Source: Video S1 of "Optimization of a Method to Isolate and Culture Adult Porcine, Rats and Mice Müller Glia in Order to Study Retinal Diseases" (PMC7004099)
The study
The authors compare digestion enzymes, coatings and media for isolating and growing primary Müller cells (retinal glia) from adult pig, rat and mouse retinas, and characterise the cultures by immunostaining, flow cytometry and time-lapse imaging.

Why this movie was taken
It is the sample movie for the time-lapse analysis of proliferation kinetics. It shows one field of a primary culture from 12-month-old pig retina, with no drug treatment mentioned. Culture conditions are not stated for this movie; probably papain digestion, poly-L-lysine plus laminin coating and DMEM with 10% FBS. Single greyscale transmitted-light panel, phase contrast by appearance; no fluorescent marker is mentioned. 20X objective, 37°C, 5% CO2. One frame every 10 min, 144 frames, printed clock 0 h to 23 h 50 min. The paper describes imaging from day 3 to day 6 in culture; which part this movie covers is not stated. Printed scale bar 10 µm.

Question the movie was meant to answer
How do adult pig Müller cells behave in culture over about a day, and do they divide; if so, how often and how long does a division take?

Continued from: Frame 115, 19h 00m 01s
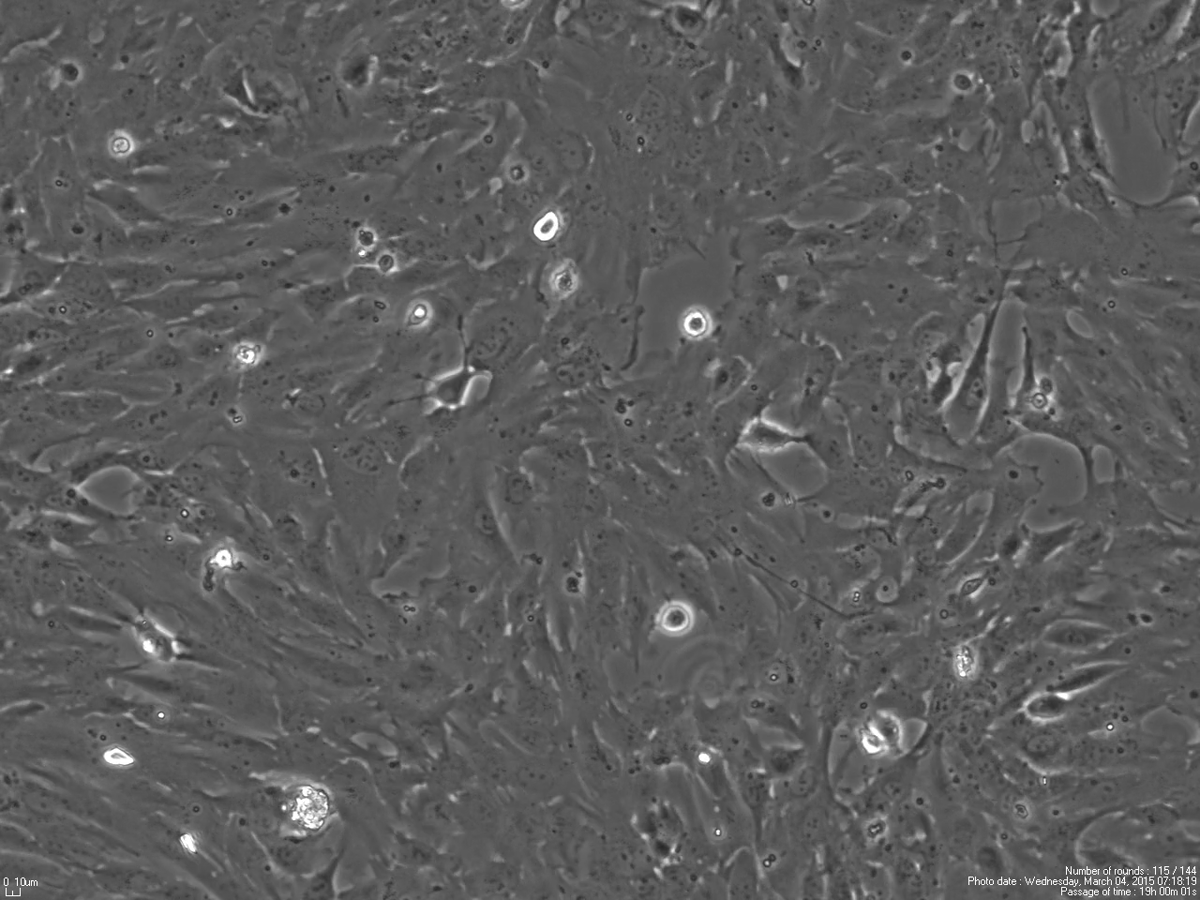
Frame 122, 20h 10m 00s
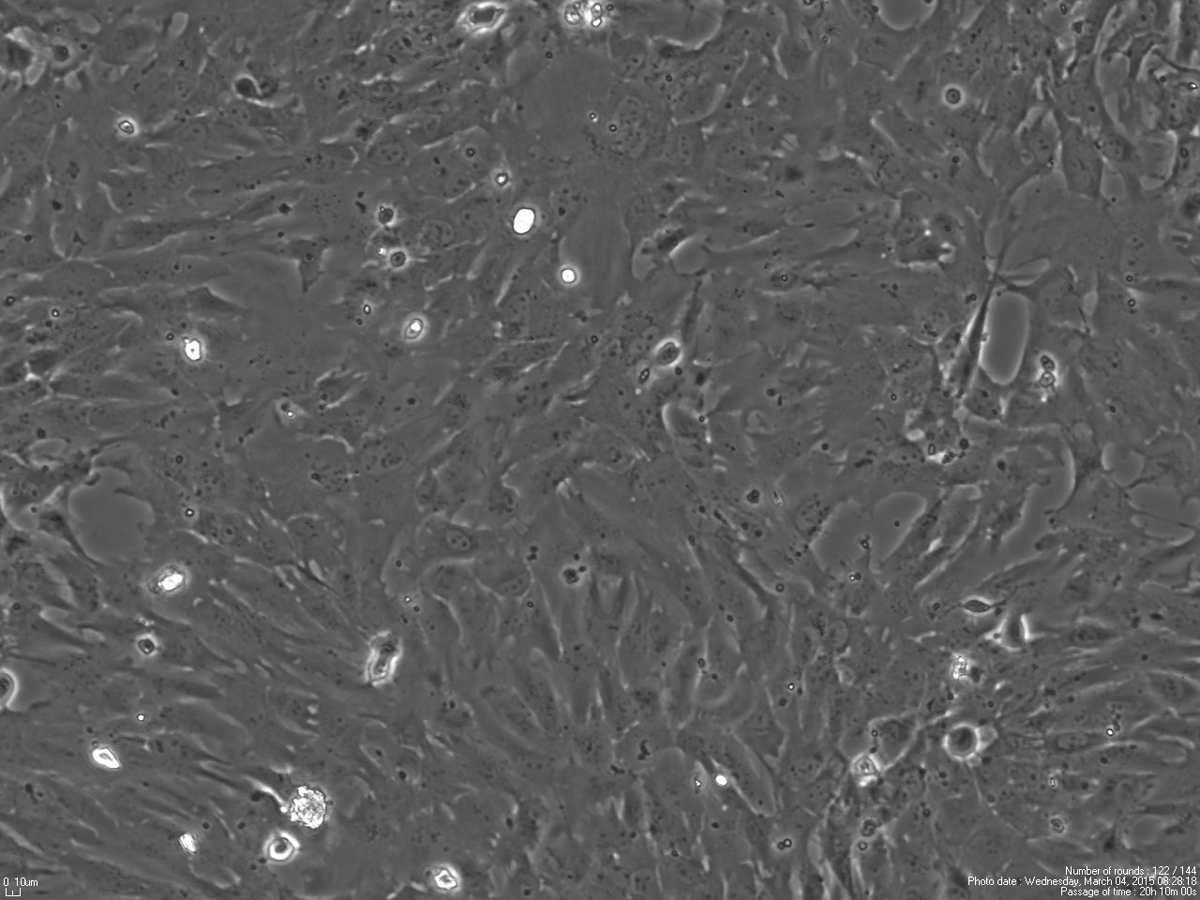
The cells keep dividing in a nearly confluent layer, and crowding has not visibly stopped mitosis. The central sphere was a doublet by 19 h 10 min and a flat pair by 19 h 20 min, confirming cytokinesis. In the left sheet, a bright spindle at 19 h 40 min showed a boundary across its middle at 19 h 50 min, and its halves had separated by 20 h, probably daughters that elongated as adhesions re-formed. The upper-gap sphere stayed round to at least 19 h 20 min, then elongated; two unequal cells lie there now, so division is plausible but unproven. Fresh rounded cells near the lower margin and left of centre await scoring.

The two unspread bodies above the centre still have no daughters. The lower has condensed from an irregular shape into a small bright sphere, which favours death over arrested mitosis.

Spreading neighbours have closed the upper gap and much of the upper-right one, probably by actin-driven protrusion, while another space has widened at the left edge, so junctions remain labile.

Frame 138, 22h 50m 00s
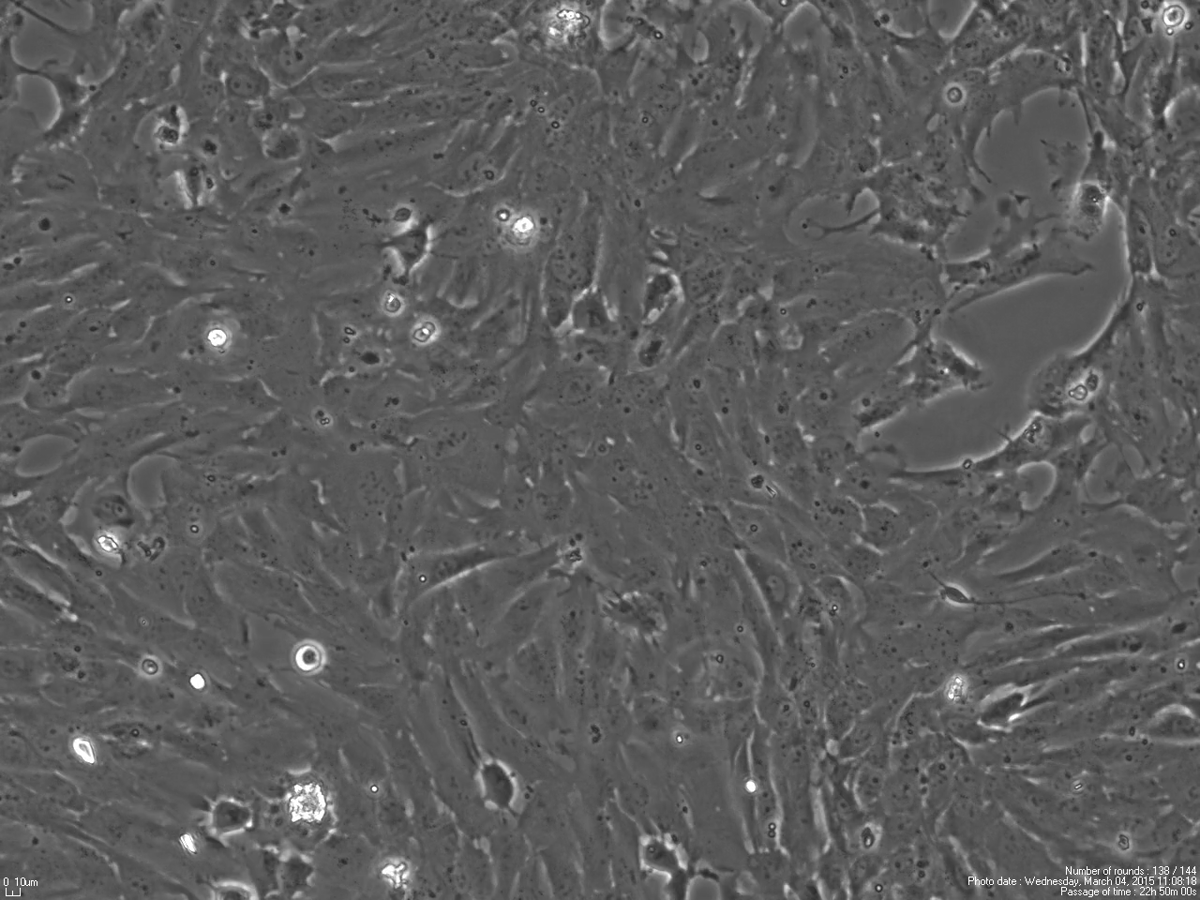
The layer tears open on the right while cells keep dividing, so near-confluence here remains mechanically unstable. The slit beside the dark spindle widened from 20 h 40 min, and by 22 h the surrounding sheet had pulled back with a smooth, taut edge. Its margin cells now look ragged and partly contracted, probably because actomyosin tension outpulled weak junctions and adhesions. At the left edge, by contrast, cells spread back and largely filled the space by about 22 h.

The rounded cells near the lower margin and left of centre had flattened by 21 h, though their daughters are hard to trace. A clearer sequence is at the lower left: a two-lobed body at 22 h became a darker, flattening pair by 22 h 20 min. A fresh sphere above it is probably entering mitosis.

Death seems to run alongside. One lower-left cell was lobed at 21 h 30 min, then condensed into a small, persistent bright body. The upper unspread body had lost its brightness by 21 h, perhaps through swelling and lysis; a bright body lies there again now, possibly another one.

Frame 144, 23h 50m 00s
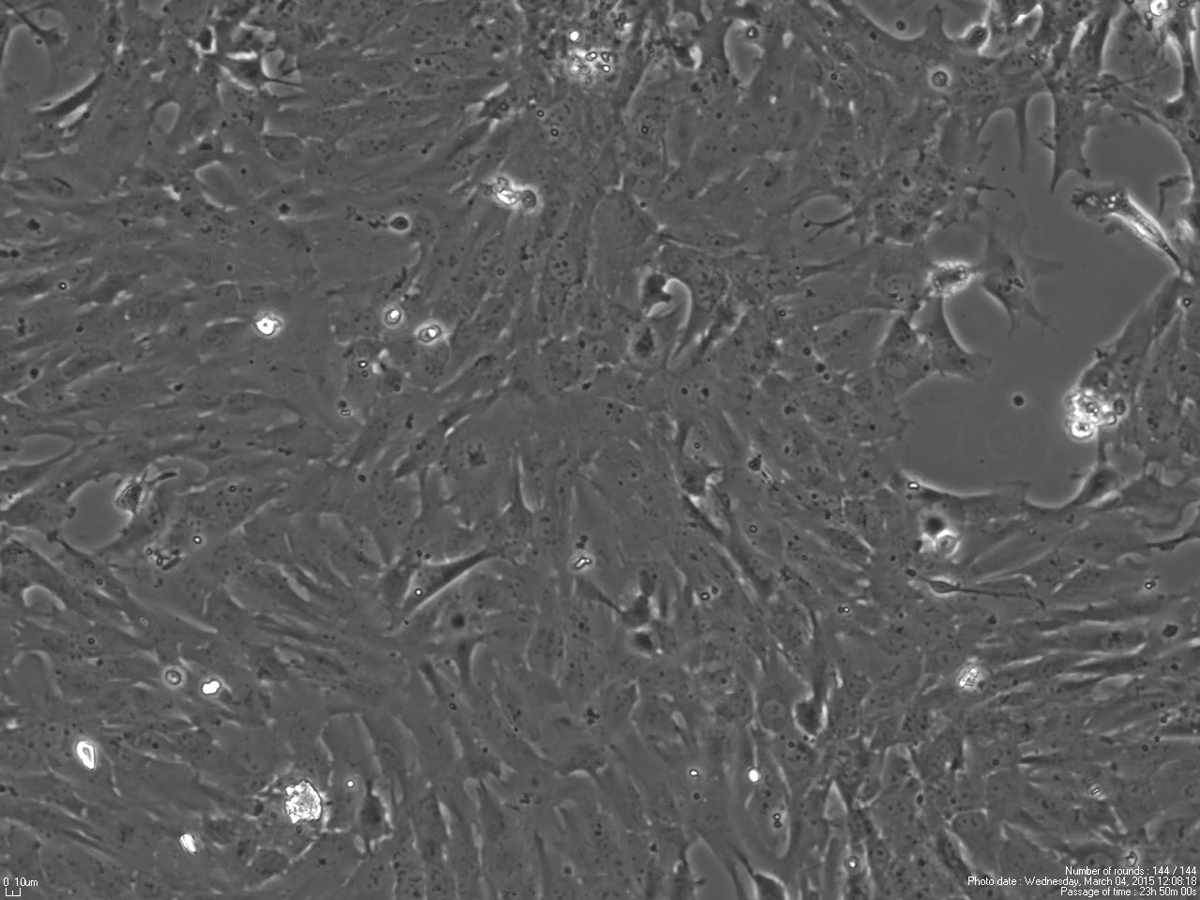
The cells keep dividing to the end, while the right-hand tear enlarges faster than its margins can heal it. The lower-left sphere was a dark two-lobed body by 23 h and a flattening pair by 23 h 10 min, confirming mitosis. Left of centre, another cell was contracting at 23 h 10 min, round at 23 h 20 min, two-lobed at 23 h 30 min and nearly flat now; near the centre, a contracted cell had split by 23 h 30 min.

At the tear, cells recoiled and their projections broke back by 23 h 20 min, and bare substrate there grew by more than half between 22 h 50 min and 23 h 40 min, then steadied. Contraction probably beat weak adhesion. On one bank a cell rebuilt a broad lamella within about 30 min; on the other, one contracted into a bright lobed mass by 23 h 40 min, its fate unknown. Local repair therefore continues, but does not yet keep pace.

Across the day, these adult cells clearly cycle, with rounding to respreading mostly taking 20–40 min at 10-min sampling. No single cell was followed through two divisions, so cycle length remains unmeasured, and Müller identity unproven without markers.

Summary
These cells, probably mostly adult Müller glia, cycle and crawl at once, turning loose patches into a nearly confluent but mechanically unstable layer. At 0 h they sit in separate groups with free edges. Lamellae, probably actin-driven, and migrating spindle cells then join the groups, linking all three by 11 h 30 min. Open substrate falls from roughly 45% of the field at 0 h to about 10% at 14 h and 5% at 20 h. Contacts remain labile throughout: cells retract, snap tethers and respread, probably through actomyosin tension and adhesion turnover.

Divisions recur across the field from the first half hour to after 23 h, with local clusters such as the one near 12 h. A dividing cell rounds, becomes two-lobed and flattens as two daughters, presumably by releasing and rebuilding adhesions. Proliferation and spreading both probably fill space, though migration into the field also contributes to an unknown degree. From 20 h 40 min the right-hand layer tears open, and the gap is still near its largest at 23 h 50 min. A few rounded bodies never spread stably and may be dying or arrested.

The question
The movie answers it partly. Cells from this adult retina clearly divide, repeatedly and throughout the day. Good sequences run from 6 h 30 min to 7 h in the central group, 10 h to 10 h 20 min in the right-hand sheet, and 22 h 50 min to 23 h 10 min at lower left. Rounding to respreading usually takes 20–40 min, occasionally nearer 50, with 10-min sampling uncertainty; this times visible mitosis, not the whole cycle. A tally by eye gives roughly 70 round-to-pair sequences in the first 13 h, about five an hour in the field, with some ambiguous. A rate per cell is not measured, because cell number was not counted and no cell was followed through two divisions. A related study tabulates about 13 h between divisions for cultured pig Müller cells (PMC8964101), which this movie was not able to test here. Contractions can mimic rounding, and without markers the dividing cells cannot be proven to be Müller glia.

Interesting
First, the near-confluent layer tears and recoils from 20 h 40 min, and the bare area there roughly doubles between 22 h 20 min and 23 h 40 min. Contractility may exceed adhesion, perhaps resembling the traction of gliotic membranes. The tear is clear; its cause is moderately likely, and local detachment is an alternative. Traction-force microscopy, laser cuts and blebbistatin would test it.

Second, two bodies stayed mostly rounded from about 8 h and each later became two spheres, by 11 h 30 min and 12 h 20 min. One sphere of the first pair can be followed unspread to the end; its partner seemed to attach only briefly before its identity became uncertain. One half of the second pair lay flat from about 14 h to 17 h, then rounded again. Failed or long-delayed cytokinesis, weak adhesion or slow death could explain this, with low confidence. Histone-reporter imaging with annexin V or a caspase reporter would separate these.

Third, local alignment does not build up as the cells crowd. Patches are as aligned at 0 h as at the end, and a rise near 17–18 h is gone by about 20 h. Division and tearing may keep scrambling any order, though this is a guess. Many cells do look spindle-shaped; porcine Müller cells are reported to become fibroblast-like and gain α-SMA in culture (reviewed in PMC8964101), and contaminating cells are also possible. Tracking shape and orientation across seeding densities, with glutamine synthetase, GFAP and α-SMA staining of the tracked cells, would help.

